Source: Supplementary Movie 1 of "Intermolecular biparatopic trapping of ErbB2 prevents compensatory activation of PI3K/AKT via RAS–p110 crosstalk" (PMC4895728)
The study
The authors compare ways of blocking the receptor ErbB2 (HER2) in human breast cancer cell lines that overexpress it. They test engineered two-epitope binding proteins (biparatopic DARPins) alongside therapeutic antibodies such as trastuzumab, and follow signalling, growth and cell death.

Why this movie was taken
It is one of a pair of time-lapse films of BT474 cells, one per agent. By caption and file order, this one is 100 nM trastuzumab; the partner film uses the DARPin 6L1G. No label in the frames names the treatment. Cells were seeded 24 h before treatment in a 12-well dish. Single-panel composite: bright field (grey), Annexin V-Alexa488 (green, phosphatidylserine exposure, early apoptosis) and propidium iodide (red, loss of membrane integrity, late apoptosis). The caption says one image every 5 min for 48 h; the printed clock spans about 48 h, suggesting about 10 min between images. No scale bar. The paper does not explain the large green area in the first frame.

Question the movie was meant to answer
Do BT474 cells become positive for either death marker during two days with trastuzumab, and if so, how many and when?

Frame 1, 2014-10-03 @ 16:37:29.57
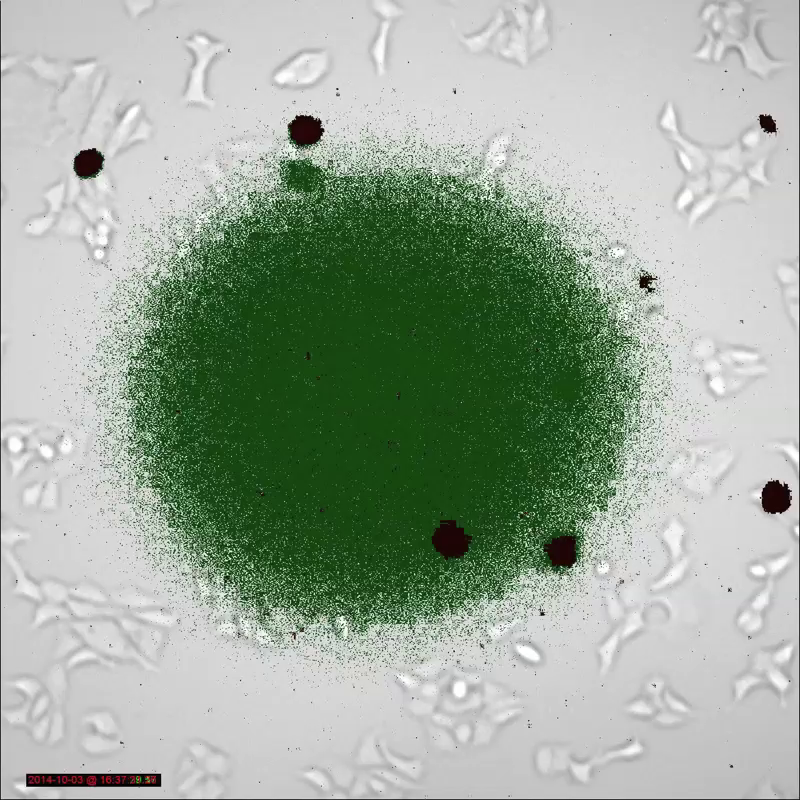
These are BT474 breast cancer cells, which carry extra copies of the ErbB2 gene and crowd their surface with its receptor. From other work, ErbB2 pairs with ErbB3 to drive PI3K-Akt signalling, which sustains growth and restrains apoptosis. Trastuzumab binds the membrane-proximal domain IV of ErbB2 and usually dampens this signalling only partly, slowing the cycle more than killing; with no immune cells in the dish, antibody-directed killing should not contribute. The experiment asks whether that pressure is enough to cause death. A dying cell would first flip phosphatidylserine outward and bind Annexin V, then admit propidium iodide to its DNA once its membrane fails.

At the start, most visible cells are alive and attached: they spread flat, extend processes and sit in small, loose islands with open substrate between them, and they carry neither marker. About seven compact bodies are already propidium iodide-positive, probably cells lost during plating, since the antibody has had little time to act. The broad Annexin V signal spans many cell widths and follows no cell outlines, so it is probably unbound probe or uneven background rather than mass apoptosis, though it hides the cells beneath, whose state cannot be judged yet.

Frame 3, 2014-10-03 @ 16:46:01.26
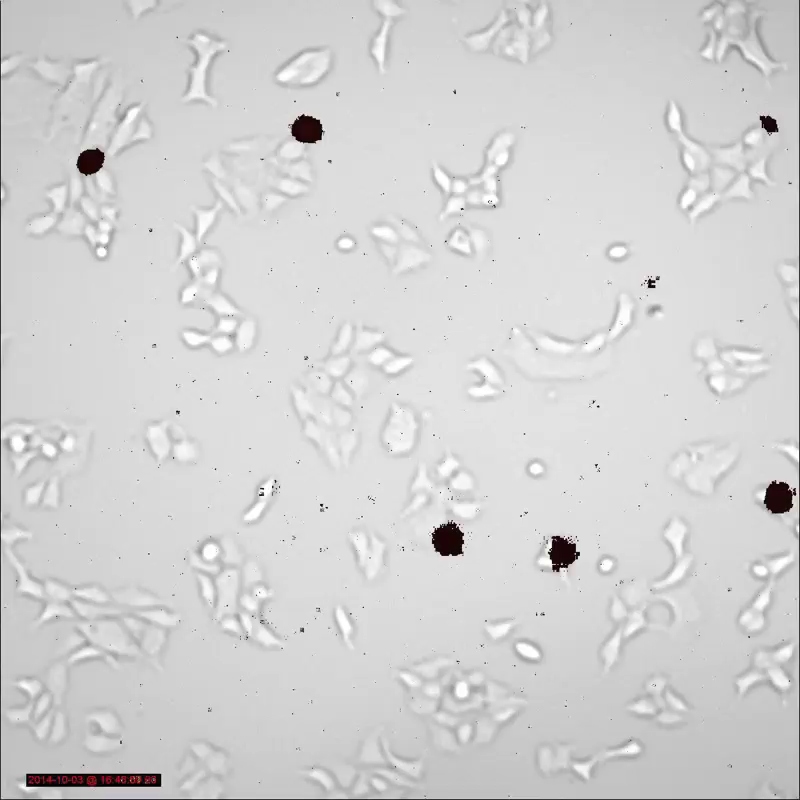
The cells that were hidden are alive. Once the broad Annexin V signal clears, within about three minutes, the central field shows flat, spread BT474 cells in cohesive islands, with intact outlines and neither marker. This strengthens the earlier reading: true phosphatidylserine exposure would follow individual membranes and would hardly reverse across so many cells in minutes, so the signal was probably unbound probe or a start-up imaging background.

No cell visibly begins to die in these nine minutes. The same seven or so propidium iodide-positive bodies stay in place, consistent with cells already dead at the start, and they provide the baseline for later counts. A few compact, rounded cells exclude propidium iodide; they could be dividing or loosely attached, and one frame cannot separate these. Trastuzumab may already be binding ErbB2, but any resulting loss of Akt signalling would not show in cell shape or these markers this soon.

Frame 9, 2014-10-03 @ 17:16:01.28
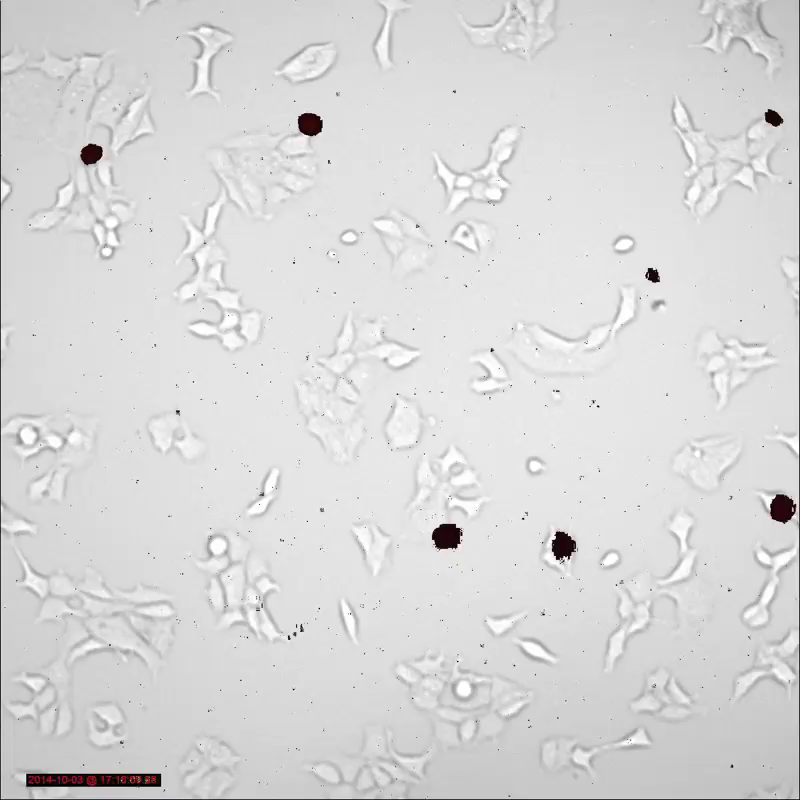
The cells remain alive and active half an hour into the recording. Several keep remodelling their edges: a cell in the island near the right margin pushes a pointed process onto open substrate, and two isolated cells low in the field become more tapered. Such protrusion needs working actin and adhesion, so these cells are not shutting down, although sharper focus exaggerates some of the change. The islands hold together, with no evident blebbing or widespread retraction.

No new cell takes up propidium iodide, and no cell-shaped Annexin V signal appears. The same seven bodies account for the count; the smallest looks more solid now, probably through focus rather than new dye entry. A few rounded cells within islands stay unstained and are probably preparing to divide, but none visibly splits, so mitosis is unproven. Trastuzumab may be dampening ErbB2 signalling by now, but these markers do not report that, and half an hour is too short to judge its effect on survival.

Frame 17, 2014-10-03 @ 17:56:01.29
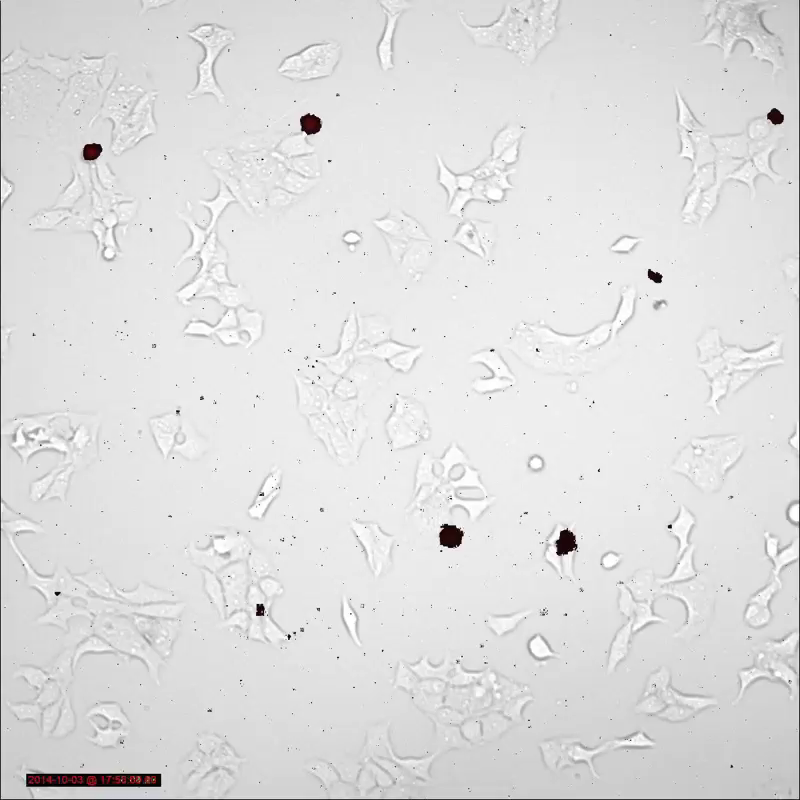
The living cells keep cycling, and trastuzumab has not visibly stopped them in this first hour or so. Three bright, rounded cells, each in a separate island on the left or at the bottom, lose that shape one after another and become irregular or flatter within about 40 minutes, without binding Annexin V or admitting propidium iodide. This strengthens the earlier guess of mitosis: such cells probably complete division and respread, though daughter pairs cannot be cleanly resolved. An isolated tapered cell low in the field now rounds up, perhaps entering division, while a compact cell right of centre extends pointed ends, showing working adhesion. Cells already committed to division would probably finish even if ErbB2 signalling were falling.

The dead body at the right margin drifts out of view, leaving six of the original seven. A small propidium iodide-positive spot appears in a lower-left island and persists, but it is smaller than the other dead bodies, so it may be debris or a fragment rather than a new death.

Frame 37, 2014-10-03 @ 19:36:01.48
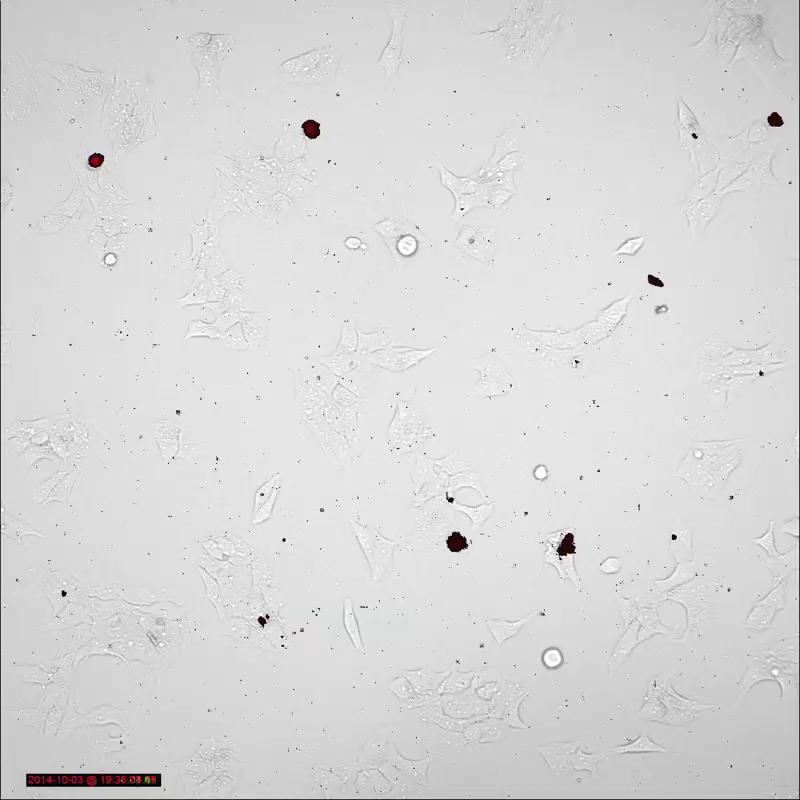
The living cells keep spreading and cycling through this second stretch, with no visible wave of death. The notched, crescent-shaped cell right of centre fills in its gap and flattens, and the narrow end of the neighbouring arc-shaped island broadens, both of which need working adhesion and actin. Most islands also look fainter, but focus drift probably explains much of that.

A cell in the small upper-central cluster has rounded up late in the interval and excludes propidium iodide, so it is probably entering mitosis. The formerly tapered cell low in the field is still rounded after some 100 minutes, briefly oval but not clearly divided; slow mitosis or weakened attachment would both fit.

The six baseline dead cells remain. A propidium iodide-positive body enters briefly at the right margin, then leaves; it could be the earlier dead cell returning. Several tiny positive spots on islands are too small to count as whole dead cells. No Annexin V outlines a cell.

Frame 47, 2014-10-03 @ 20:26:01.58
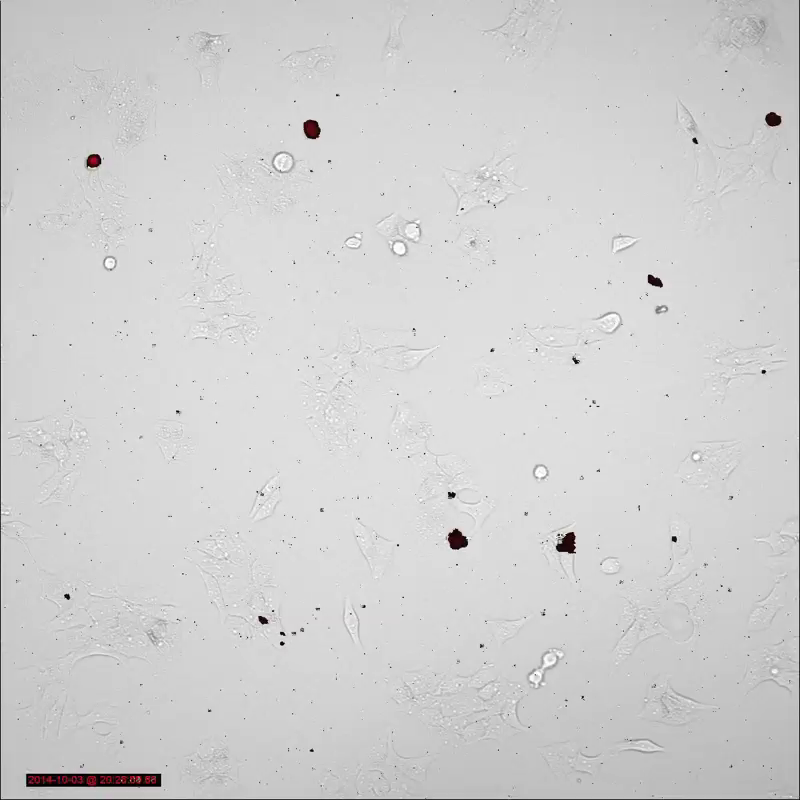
BT474 cells are completing division nearly four hours into the recording. The rounded cell in the upper-central cluster becomes knobbly, then resolves into two bright daughters. The formerly tapered cell low in the field, round for over two hours, shows a central stripe, probably chromosomes aligned at metaphase, and then splits into a joined, lobed pair within about ten minutes. This settles the earlier doubt: it was in a long mitosis, not losing attachment. The lobes are probably cortical blebs, common as cells divide, since the pair stays free of both markers.

Two more cells round up, probably to enter mitosis: one in the upper-left island, the other late, at the broad end of the arc-shaped island. From other work, trastuzumab mainly delays cells in G1, so cells already past that point would still divide; these divisions do not show that ErbB2 signalling is intact.

The six baseline dead cells remain, with no clear new whole-cell death.

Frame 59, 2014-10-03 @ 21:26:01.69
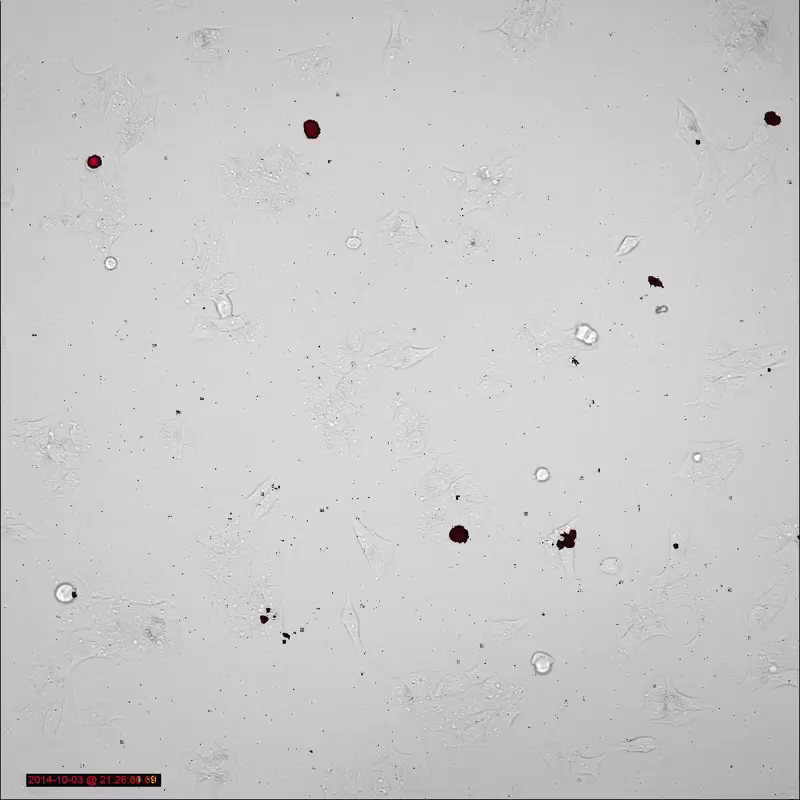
BT474 cells keep passing through mitosis and reattaching, so trastuzumab has not stopped cells already close to division. The rounded cell in the upper-left island becomes lobed within about ten minutes and flattens by about half an hour; the upper-central daughters respread just as quickly. The cell at the end of the arc-shaped island stays round for most of the hour, then pinches into two. Another rounds up in the lower-left island, and a cell in the left-central island contracts late, both probably entering mitosis.

The low pair behaves as two daughters that have not yet gripped the substrate. Blebbing lobes joined by a thin bridge swing apart, lose their blebs within about half an hour, then draw together until one daughter partly covers the other. The outline becomes nearly single by about 40 minutes, but a boundary between a brighter and a flatter cell stays visible, so completed or nearly completed cytokinesis fits better than a binucleate cell. Poor adhesion while still tethered would let them roll together. Dying is unlikely, as neither binds Annexin V or admits propidium iodide.

The six baseline dead cells remain, with no clear new death.

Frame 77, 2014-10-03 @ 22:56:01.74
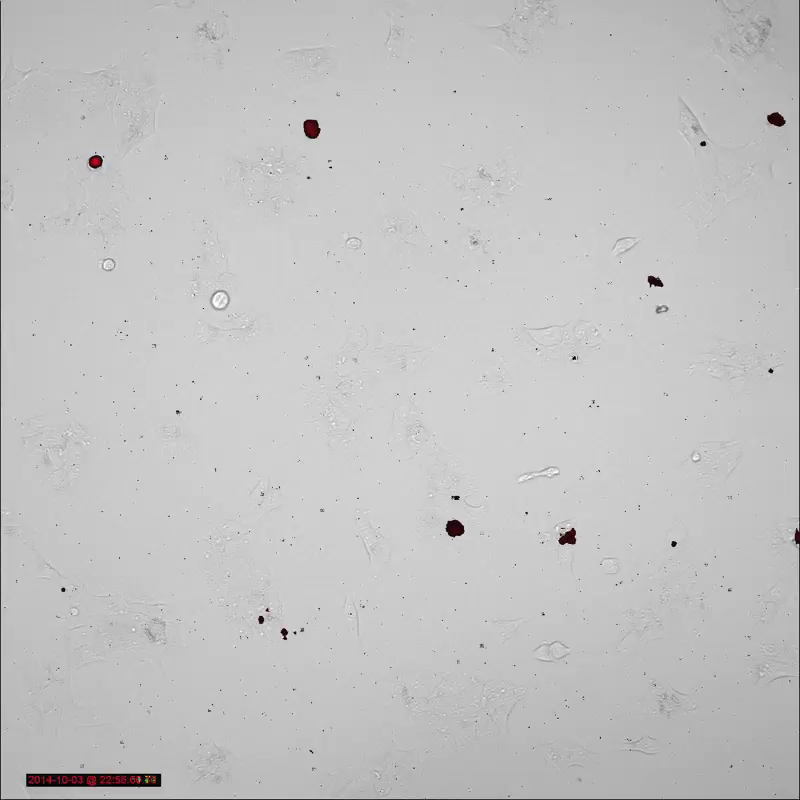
BT474 cells continue to divide and re-adhere more than six hours in, with no sign yet that trastuzumab is killing them. The rounded cell in the lower-left island draws out into an irregular strand, separates into two bodies and flattens, all within about an hour. The pair at the arc-shaped island's end also respreads. The left-central cell completes its rounding and stays round for over an hour, probably in mitosis.

The low pair finally spreads as two cells lying side by side, with a clear boundary between them and each drawing out its own pointed edge. The long mitosis therefore gave two attached, viable daughters, and their slow respreading, more than an hour and a half after the split, was a delay in adhesion rather than a failed division.

A compact, isolated round cell blebs for half an hour or more, then stretches into a slender spread form. Blebbing here has not led to apoptosis: the cell re-adheres and binds neither marker. It may be leaving mitosis, but I cannot resolve two daughters.

The six baseline dead cells remain. A propidium iodide-positive body at the right margin is probably the earlier one returning.

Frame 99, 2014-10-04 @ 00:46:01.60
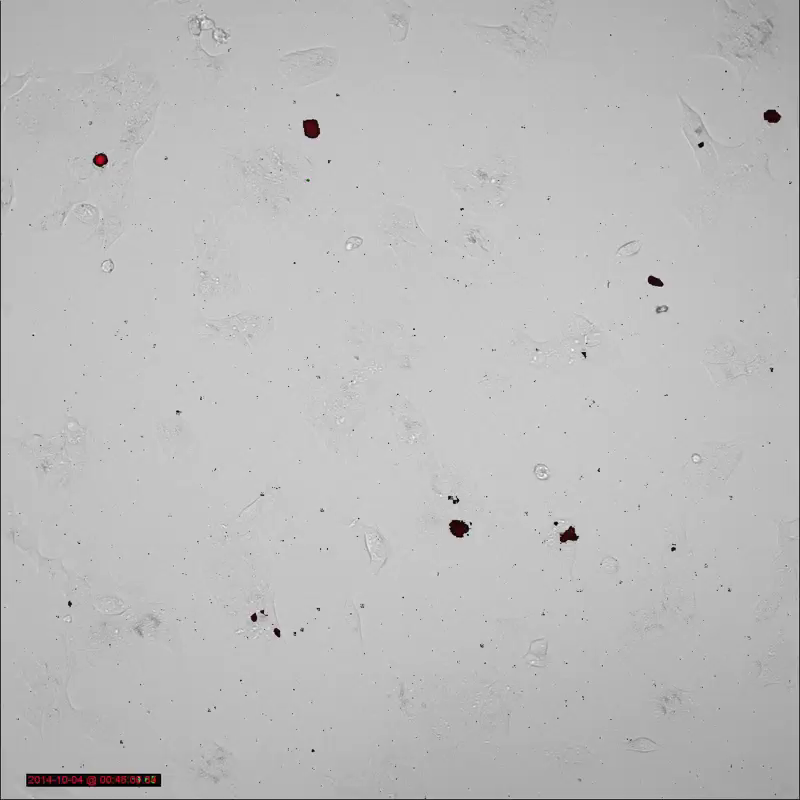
BT474 cells are still dividing about eight hours in, including cells that round up only now, so trastuzumab has not emptied the G2 and mitotic pool. In the arc-shaped island, a cell rounds early in the interval, shows a central stripe that is probably the metaphase plate, then splits into two blebbing daughters joined by a thin bridge. They flatten well before the end, with the whole sequence fitting inside the interval. The long-rounded left-central cell divides and respreads too, as does a cell in the left-edge island; a cell at the top margin rounds and becomes a lobed cluster, probably in cytokinesis.

The slender cell weakens my earlier reading of stable re-adhesion: it pivots, shortens and contracts into a granular ball. It binds neither marker, so poor attachment is likelier than death for now. The low pair stays two separate cells: one briefly rounds on top of the other, then both spread into angular, pointed shapes along a shared edge. They are sisters keeping contact while their adhesion is still weak.

The six baseline dead cells remain; the propidium iodide-positive body at the margin leaves again, and no new death appears.

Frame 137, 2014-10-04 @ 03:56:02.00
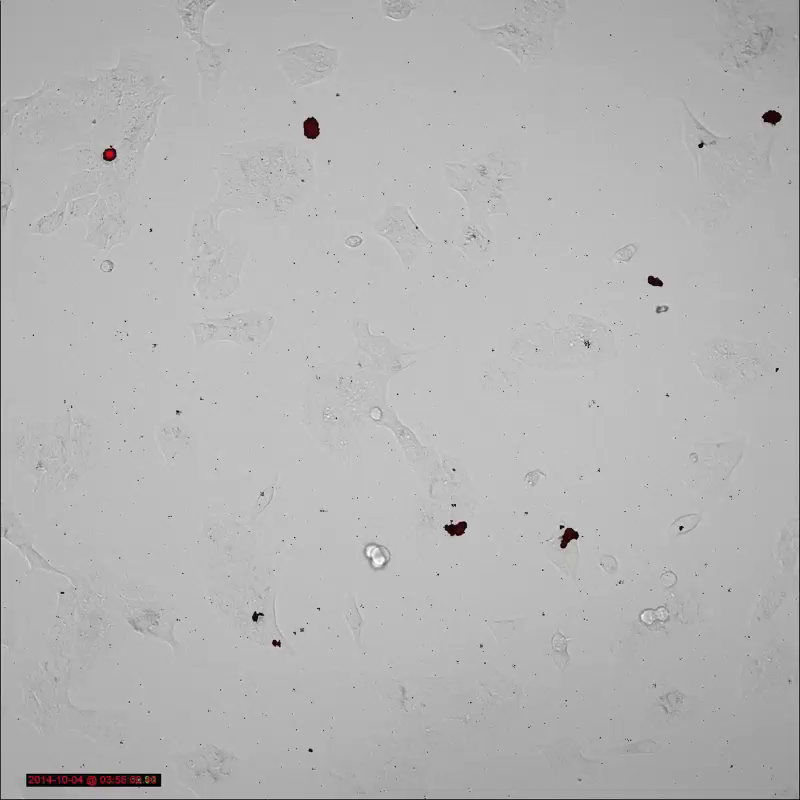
BT474 cells are still dividing more than eleven hours in, so trastuzumab has neither emptied the dividing pool nor caused visible death. A cell in the upper-left island and one in the lower-left island are each round for under an hour, then split into beaded pairs at about one hour and flatten. In the central strand, a cell becomes a beaded chain, probably blebbing during cytokinesis, while its neighbour rounds up, holds a metaphase-like stripe for about 50 minutes, then divides and flattens, leaving one small round body. Two cells low on the right round in turn; the second is now a bright pair.

One cell below the central strand behaves differently. It rounds up, splits into two bright lobes, then remains a compact, notched pair for over an hour and a half. Cytokinesis may have stalled or respreading may be delayed; it carries neither marker, so death is unsupported.

The slender cell that balled up is a clean vacuolated sphere for about two hours, then crumples into a coarse body with one thin process. That is a weak attempt at re-attachment or early decline; its membrane still excludes propidium iodide. The two low daughters spread into a tapered pair, supporting their viability. The six baseline dead cells remain.

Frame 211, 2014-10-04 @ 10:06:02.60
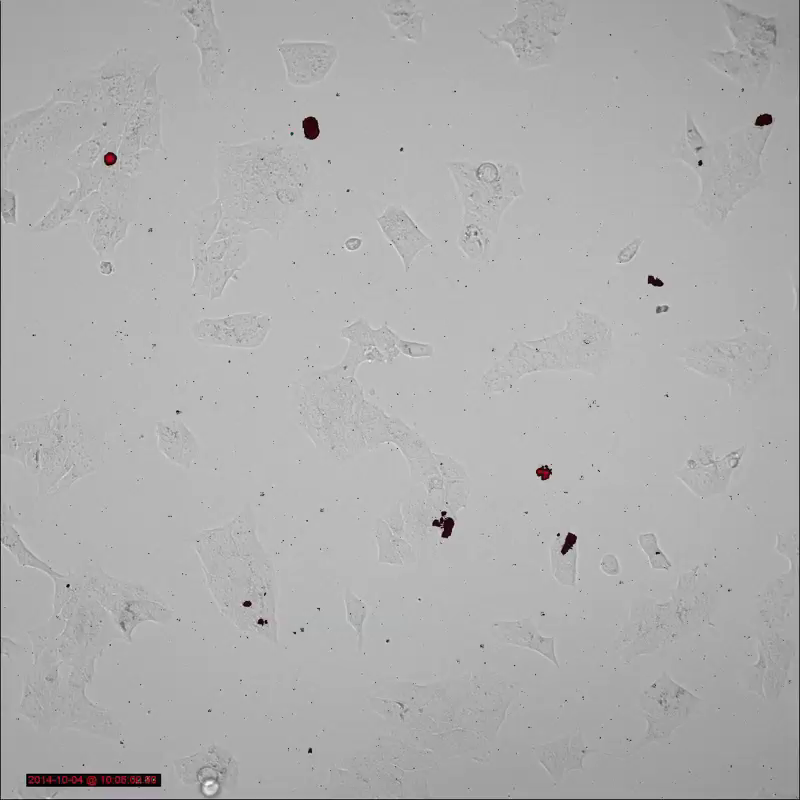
The first convincing new death occurs about seventeen hours in, but it is a single cell. The slender cell that balled up earlier never respreads: over this interval it loses its last process and shrinks to a small, granular body in the same place right of the central strand. It starts to take up propidium iodide only about ten minutes before the end and brightens from one image to the next, so its membrane has just failed. No Annexin V signal appears on it beforehand; phosphatidylserine exposure may have been too weak to detect, or the cell died by lysis rather than apoptosis. It was poorly attached for about ten hours, so loss of adhesion could have led to its death, and one isolated cell cannot be attributed to trastuzumab.

The attached population remains viable and keeps dividing. The notched pair below the central strand blebs and loosens after about 20 minutes and is flat by about an hour, so its respreading was delayed rather than its division failed. Two cells in the strand round up, form bright pairs and flatten within roughly three hours. New round cells at the end, in the upper-central cluster and at the lower margin, are probably entering mitosis, so any G1 arrest is incomplete. The six baseline dead cells remain.

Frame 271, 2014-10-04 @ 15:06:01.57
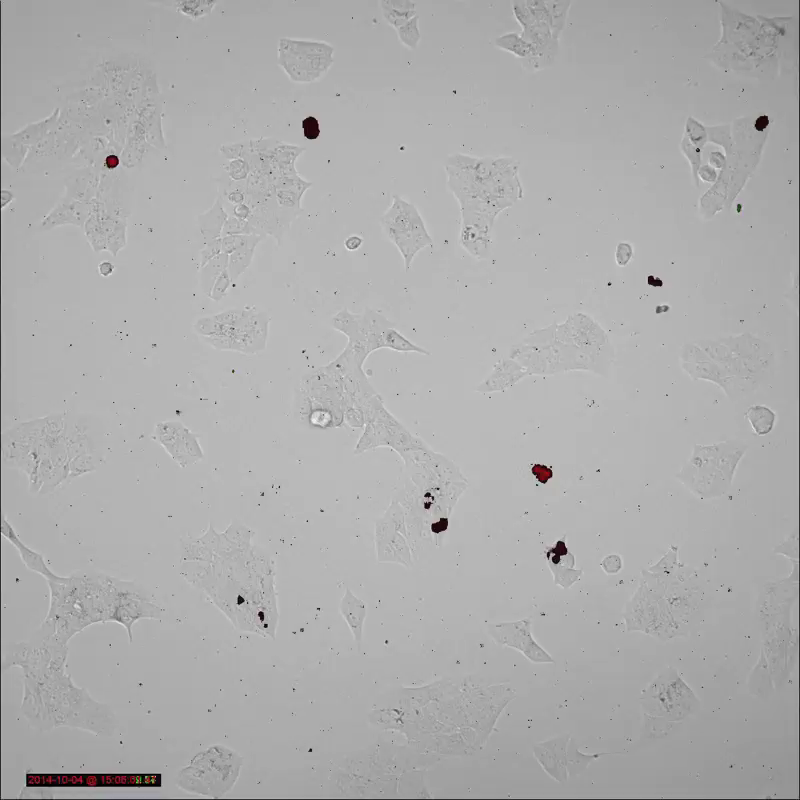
BT474 cells still enter and complete mitosis more than twenty-two hours in, so any trastuzumab block in G1 is leaky. S, G2 and M in many cultured human cells last roughly half a day, so some of these cells probably passed into S phase under antibody. Cells already round at the start flatten within about an hour and a half. An unusually large cell in the lower-left island then rounds up and respreads by the end, while one in the arc-shaped island rounds, pairs and flattens. The upper-right island finishes with a probable daughter pair, and a fresh bright round cell appears in the central strand.

The newly dead cell takes up more propidium iodide across its body, consistent with dye filling a permeable cell. No further whole-cell death appears. Late Annexin V beside the upper-right island is only a speck, probably debris. Two of the six baseline dead cells change shape or break up where they lie on living cells, which probably drag or fragment them as they move.

